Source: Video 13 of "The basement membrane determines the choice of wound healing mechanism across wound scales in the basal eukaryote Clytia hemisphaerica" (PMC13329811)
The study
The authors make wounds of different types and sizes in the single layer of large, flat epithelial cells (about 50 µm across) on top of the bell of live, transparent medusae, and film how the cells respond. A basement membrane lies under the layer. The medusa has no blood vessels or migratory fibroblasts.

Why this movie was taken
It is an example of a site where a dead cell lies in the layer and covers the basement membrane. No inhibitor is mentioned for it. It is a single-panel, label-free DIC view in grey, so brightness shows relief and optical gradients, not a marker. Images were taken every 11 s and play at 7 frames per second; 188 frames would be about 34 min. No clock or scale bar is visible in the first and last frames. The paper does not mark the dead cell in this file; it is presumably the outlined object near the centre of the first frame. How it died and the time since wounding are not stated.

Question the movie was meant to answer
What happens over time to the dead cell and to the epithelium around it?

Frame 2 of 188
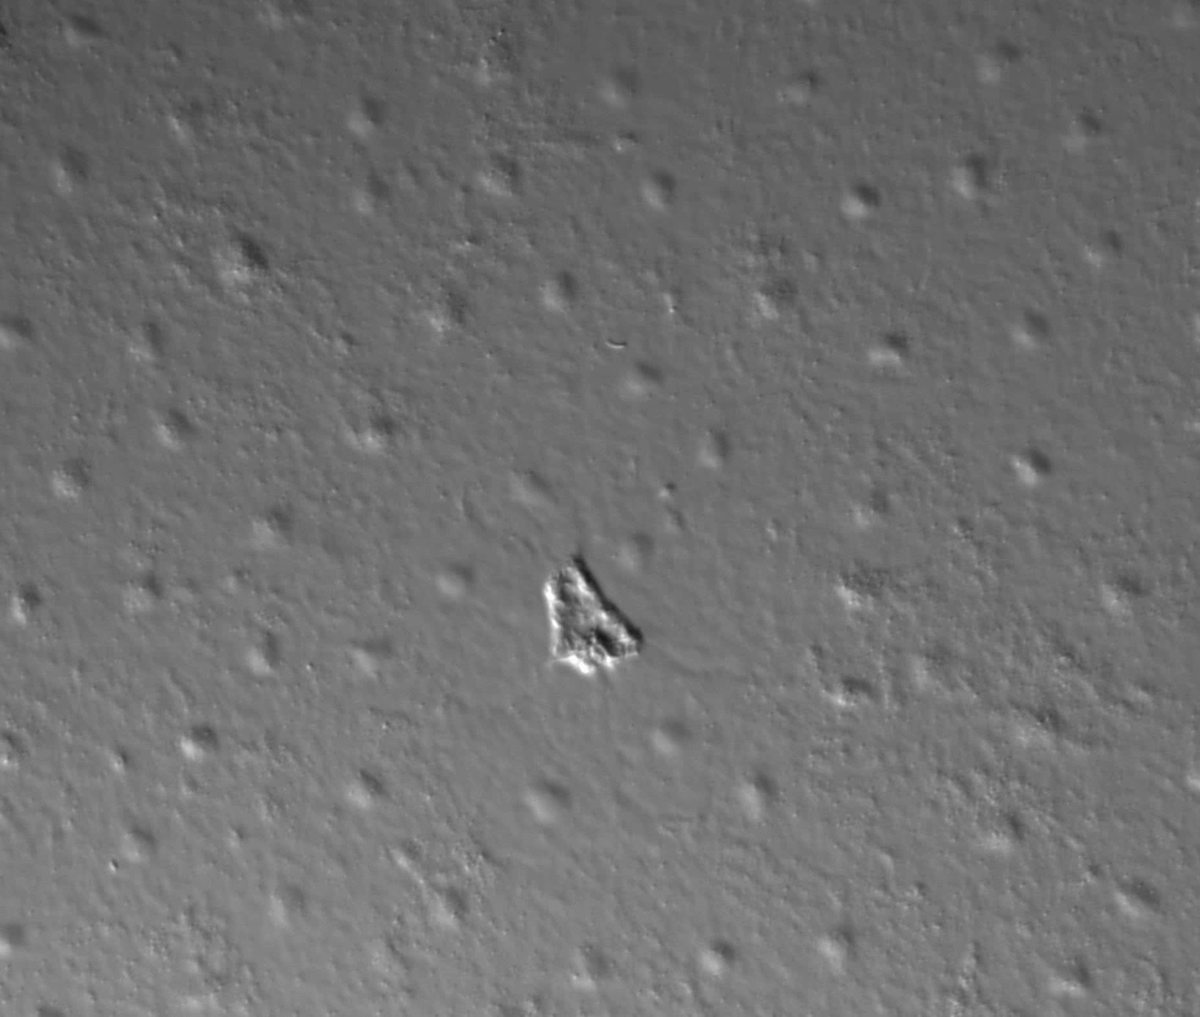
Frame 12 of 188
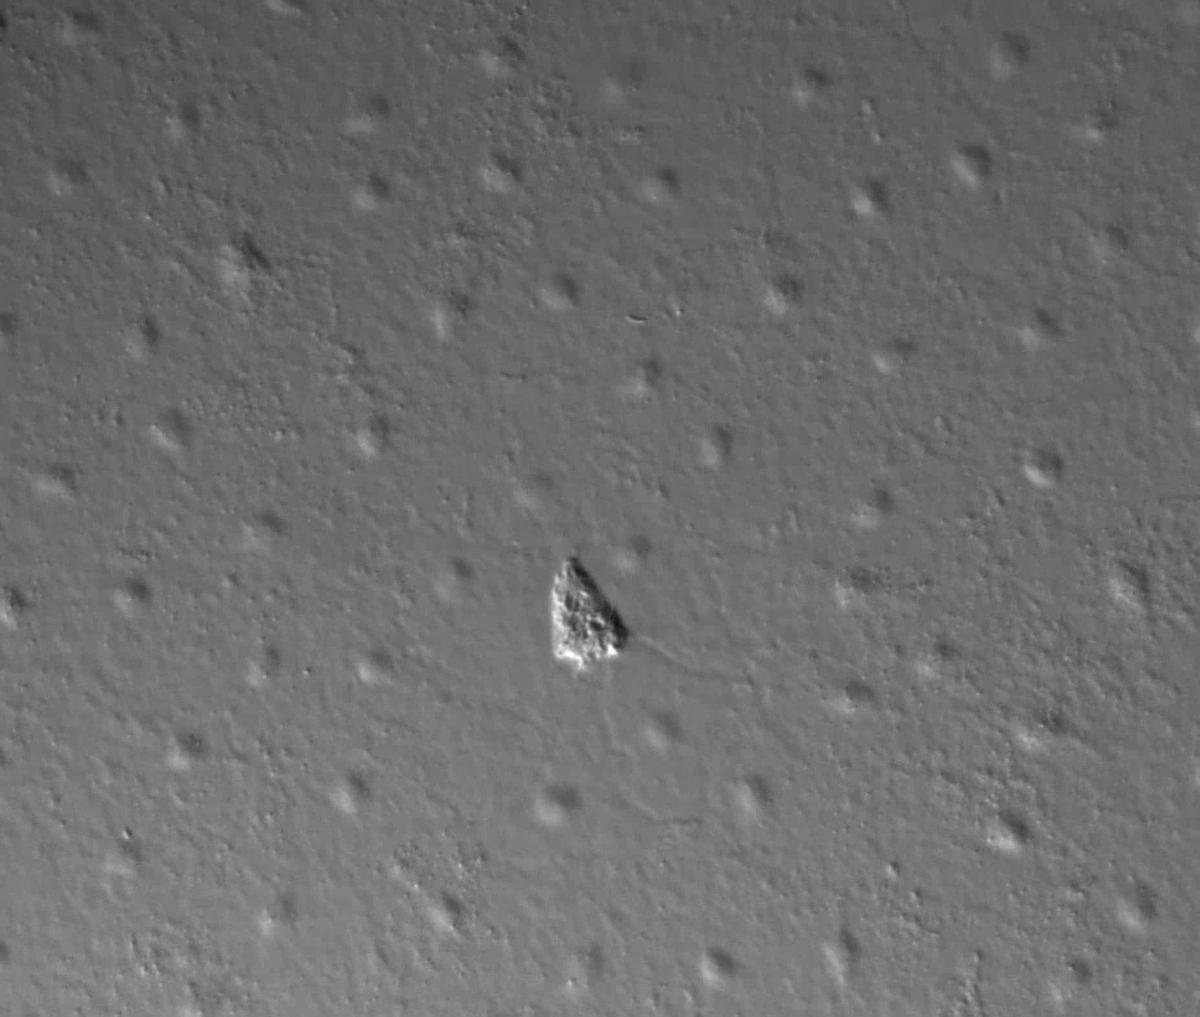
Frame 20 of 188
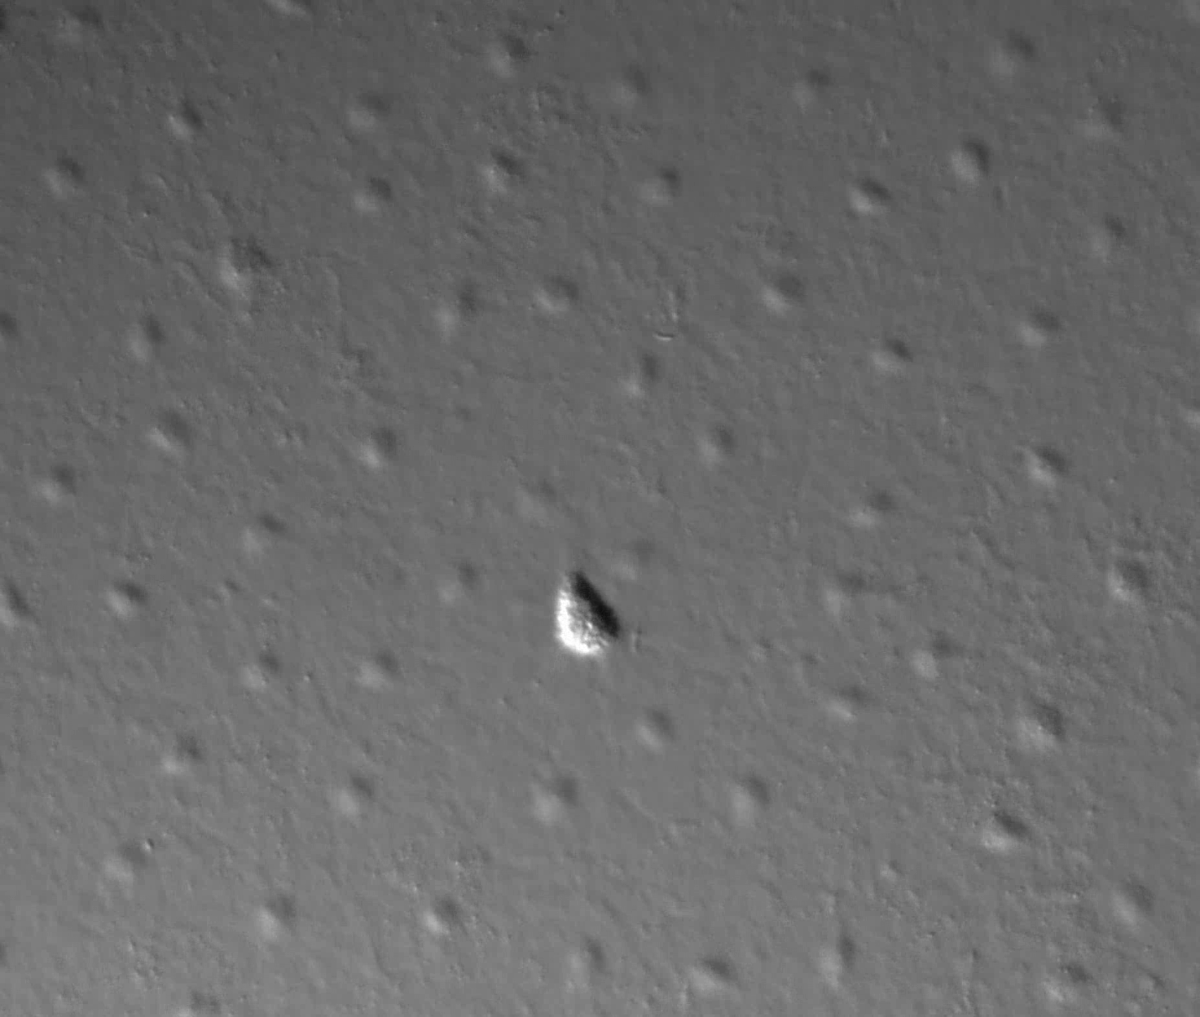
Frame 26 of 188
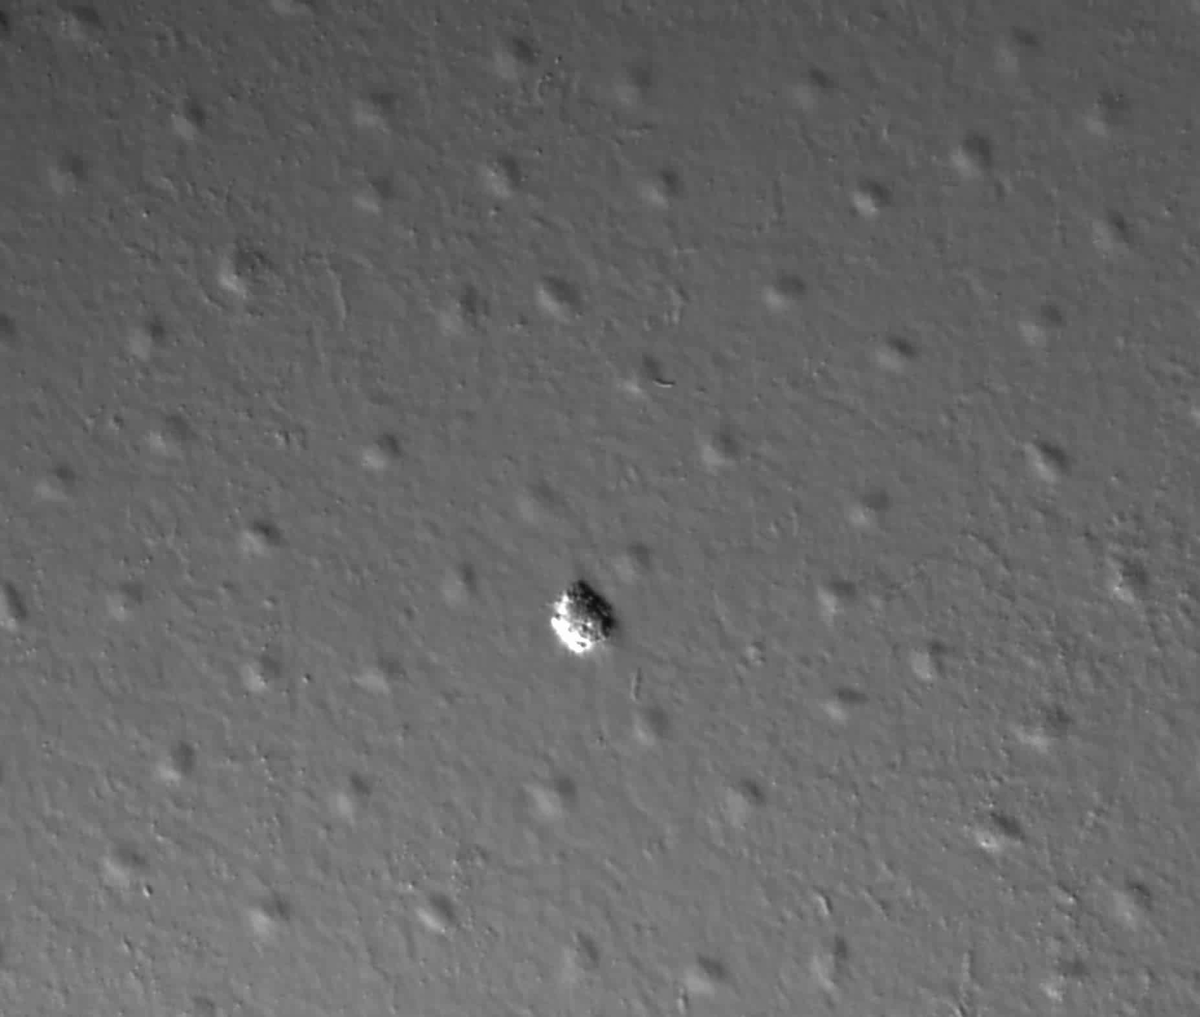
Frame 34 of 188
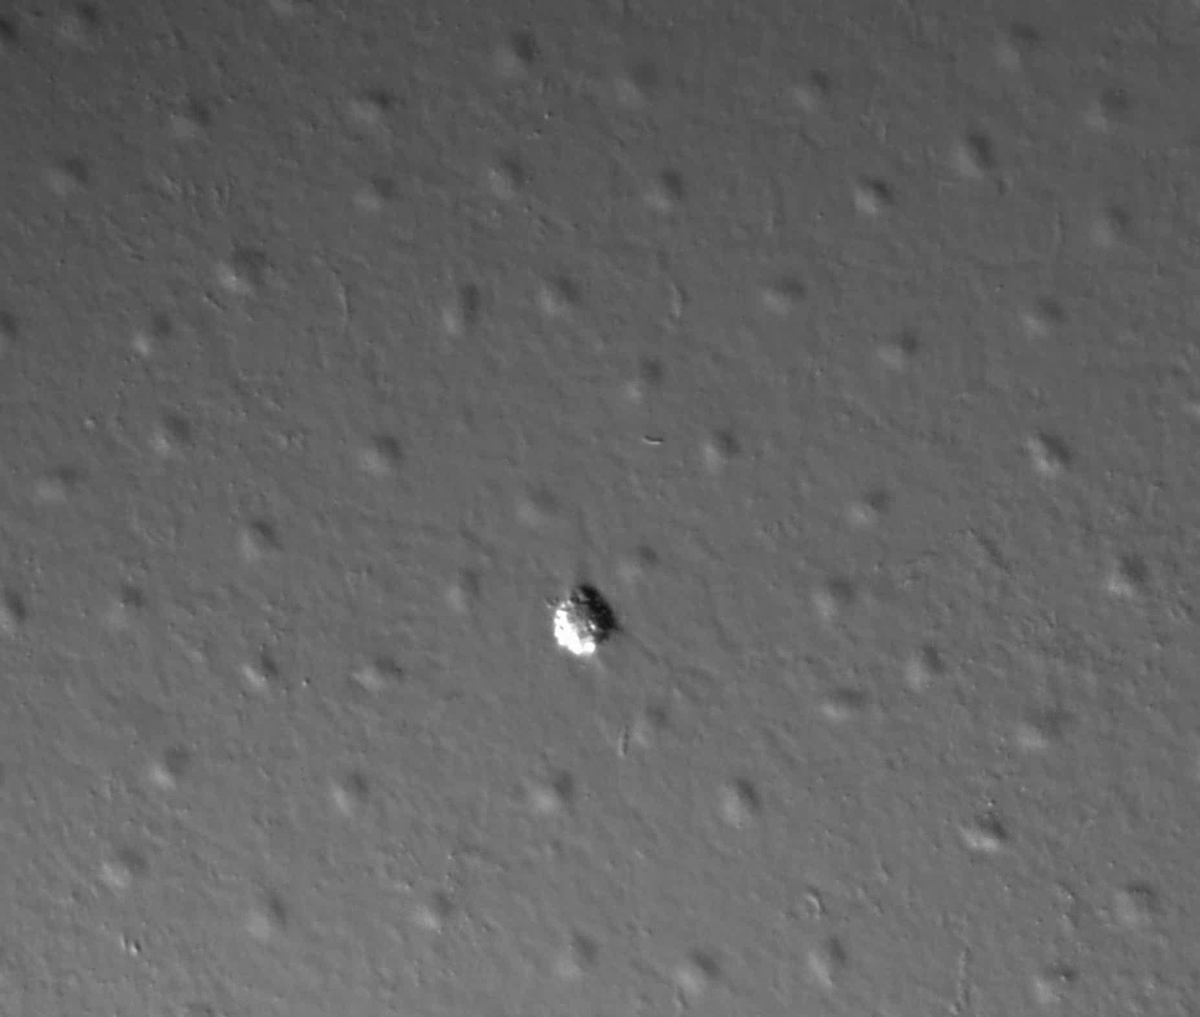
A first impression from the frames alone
The corpse gives up most of its area before the neighbours' nuclei have moved much. Frames: by about frame 26 the corpse outline falls to roughly a third, its edge stays against the layer with no visible gap, and nuclei facing each other across the site come only a few percent closer. Known: a continuous sheet must cover the vacated area by moving or spreading cell edges. Inference: the neighbours' margins advance first, by attached edges being pulled or by thin sheets too faint for DIC, while the cell bodies lag. A purse string that drew whole cells in should move nuclei sooner. Separating edge closure from cell-body movement could show how a site covered by a corpse differs from an open wound.

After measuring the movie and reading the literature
Neighbouring cells follow a shrinking dead cell inward
In one film of one dead cell in jellyfish skin, the five nearest nuclei all move inward as the dead cell shrinks, by roughly the amount the lost area requires, so most of the filmed shrinkage needs no separate advance of cell edges; a short early lag and one unexplained jump between the first two frames remain open.

What could not be tested comes first. There is one corpse, no membrane label and no inhibitor at a corpse, so neighbours' borders and the cause of movement are unseen. The control and leave-one-out tests were run, and the second went partly against my reading.

The dead cell shrinks early: 13,984 px2 in frame 1, 7,959 in frame 2, 4,118 in frame 26, then flat. 'About a third' holds only against frame 1; 61% of the loss is in one step, where the view jumps and focus changes. Over frames 2-26 the outline roughly halves.

Neighbours do not stay put. All 5 of 5 first-ring nuclei are inward by frame 26, by 11-13 px on average, while the corpse's mean radius falls 14 px. Movement of a few percent is expected: spread round a circle of radius 137 px, the lost area shifts points only about 4.5 px. The ring joining the five nuclei shrinks 16%, and 0 of 22 rings elsewhere shrink as much. It loses 6,438 px2 against 3,841 for the corpse. Texture flows inward out to about 260 px in frames 13-25, and tissue farther out is stretched. Open wounds agree in 2 of 2 movies measured: ring loss is 1.09 and about 1.15 times gap loss.

Several measurements favour a short lag. In frames 2-12 only 3 of 5 nuclei are inward, their mean movement is 0.30-0.65 of the margin's, and a wider ring of eight nuclei grows. Half-way times put the nuclei 3-4 frames late, though both intervals reach zero. Without nucleus SSE the ring does not shrink at all in frames 2-12, and loses less than the corpse by frame 26. So a lag of about half a minute is open; bodies staying behind through frame 26 is not.

In the frame 1-2 step the corpse loses 43% while the five valid distances change by -2.5 to +5%. A hidden time gap, self-retraction of the corpse, or edges sliding under it would each fit. Counting from frame 1, the ring supplies 61-84% of the area lost.

The paper shows this corpse in Fig 5B, ascribes it to cable contraction without lamellipodia, and draws the scheme in Fig 7; nuclei are not measured at a corpse in anything I read. In MDCK cells, early basal sealing under a dying cell is known. What is left as new is one measured event that looks like ordinary sheet contraction.

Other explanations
1. Edges or thin sheets advance first for about the first 10 frames, bodies follow (the first reader, narrowed to f2-12): about 20%. For: radial ratio 0.30-0.65, half-way times 3-4 frames late, only 3 of 5 nuclei inward at f12, and without nucleus SSE the ring does not shrink at all in f2-12. Against: with all five nuclei the ring loss equals the corpse loss; 0 of 22 control rings shrink as much; both lag intervals reach zero.
2. Corpse rounds up by itself and uncovers tissue already there, f2-26: about 10%. Against: the surrounding tissue does move in. No membrane image excludes it early on.
3. Drift, focus or segmentation artefact, f2-26: about 5%. Against: frame-to-frame shifts are mostly below 0.4 px, three thresholds agree, control rings do not shrink.
FRAME 1-2 STEP, judged separately (n=1 step): hidden time gap with the epithelium closing partly unseen, about 35%; corpse retracting by itself, about 35%; neighbours' edges sliding under it with bodies still, about 15-20%; outline or focus artefact, the rest. Against all: the step coincides with reframing, refocusing and a 2-3% scale change. The corpse loses about 6,000 px2 in this step against 200 px2 in the next, which points to a gap or to a sudden collapse. Allowing for scale moves the ring's change from +423 to -1,816 px2, still well below the corpse's loss.

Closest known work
Nearest opened: PMC13329811 (source, passages; Figs 5 and 7). Same: this very corpse, ascribed to cable contraction. Left as new: only the count of nuclear ring area against corpse area in one event.
PMC5735930 (2017, passages): same animal; nuclei hand-tracked moving as a sheet into an open wound. Differs: no corpse; no nucleus-margin comparison in the passages read.
PMC7810754 (2021, passages): MDCK; basal area under a dying cell closes first by lamellipodia, before the apical side closes by the purse string. Nearest precedent for the first reader's idea. Differs: cultured cells, edges at two heights rather than nuclei.
PMC4309897 (not opened, abstract): contractile cables strain surrounding tissue to close non-adherent gaps; a lead only.

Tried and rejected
Automatic nucleus detection missed the nearest nucleus and gave only four within 200 px; replaced by 12 hand-picked nuclei with template tracking. In frame 1-2 matching, SW and E were mismatched (about 44 and 88 px) and every distance using them is dropped. Automatic gap area in S9 caught part of the gap; replaced by hand outlines. S11 does not close. S9's ring excludes one nucleus at the frame edge, where tracking failed at once. The claim in the first version that cell bodies 'supply all the area' at each stage was withdrawn: leave-one-out shows it depends on nucleus SSE. Fig 5B time labels cannot show that frames 1 and 2 are 11 s apart, since they may come from frame counts.

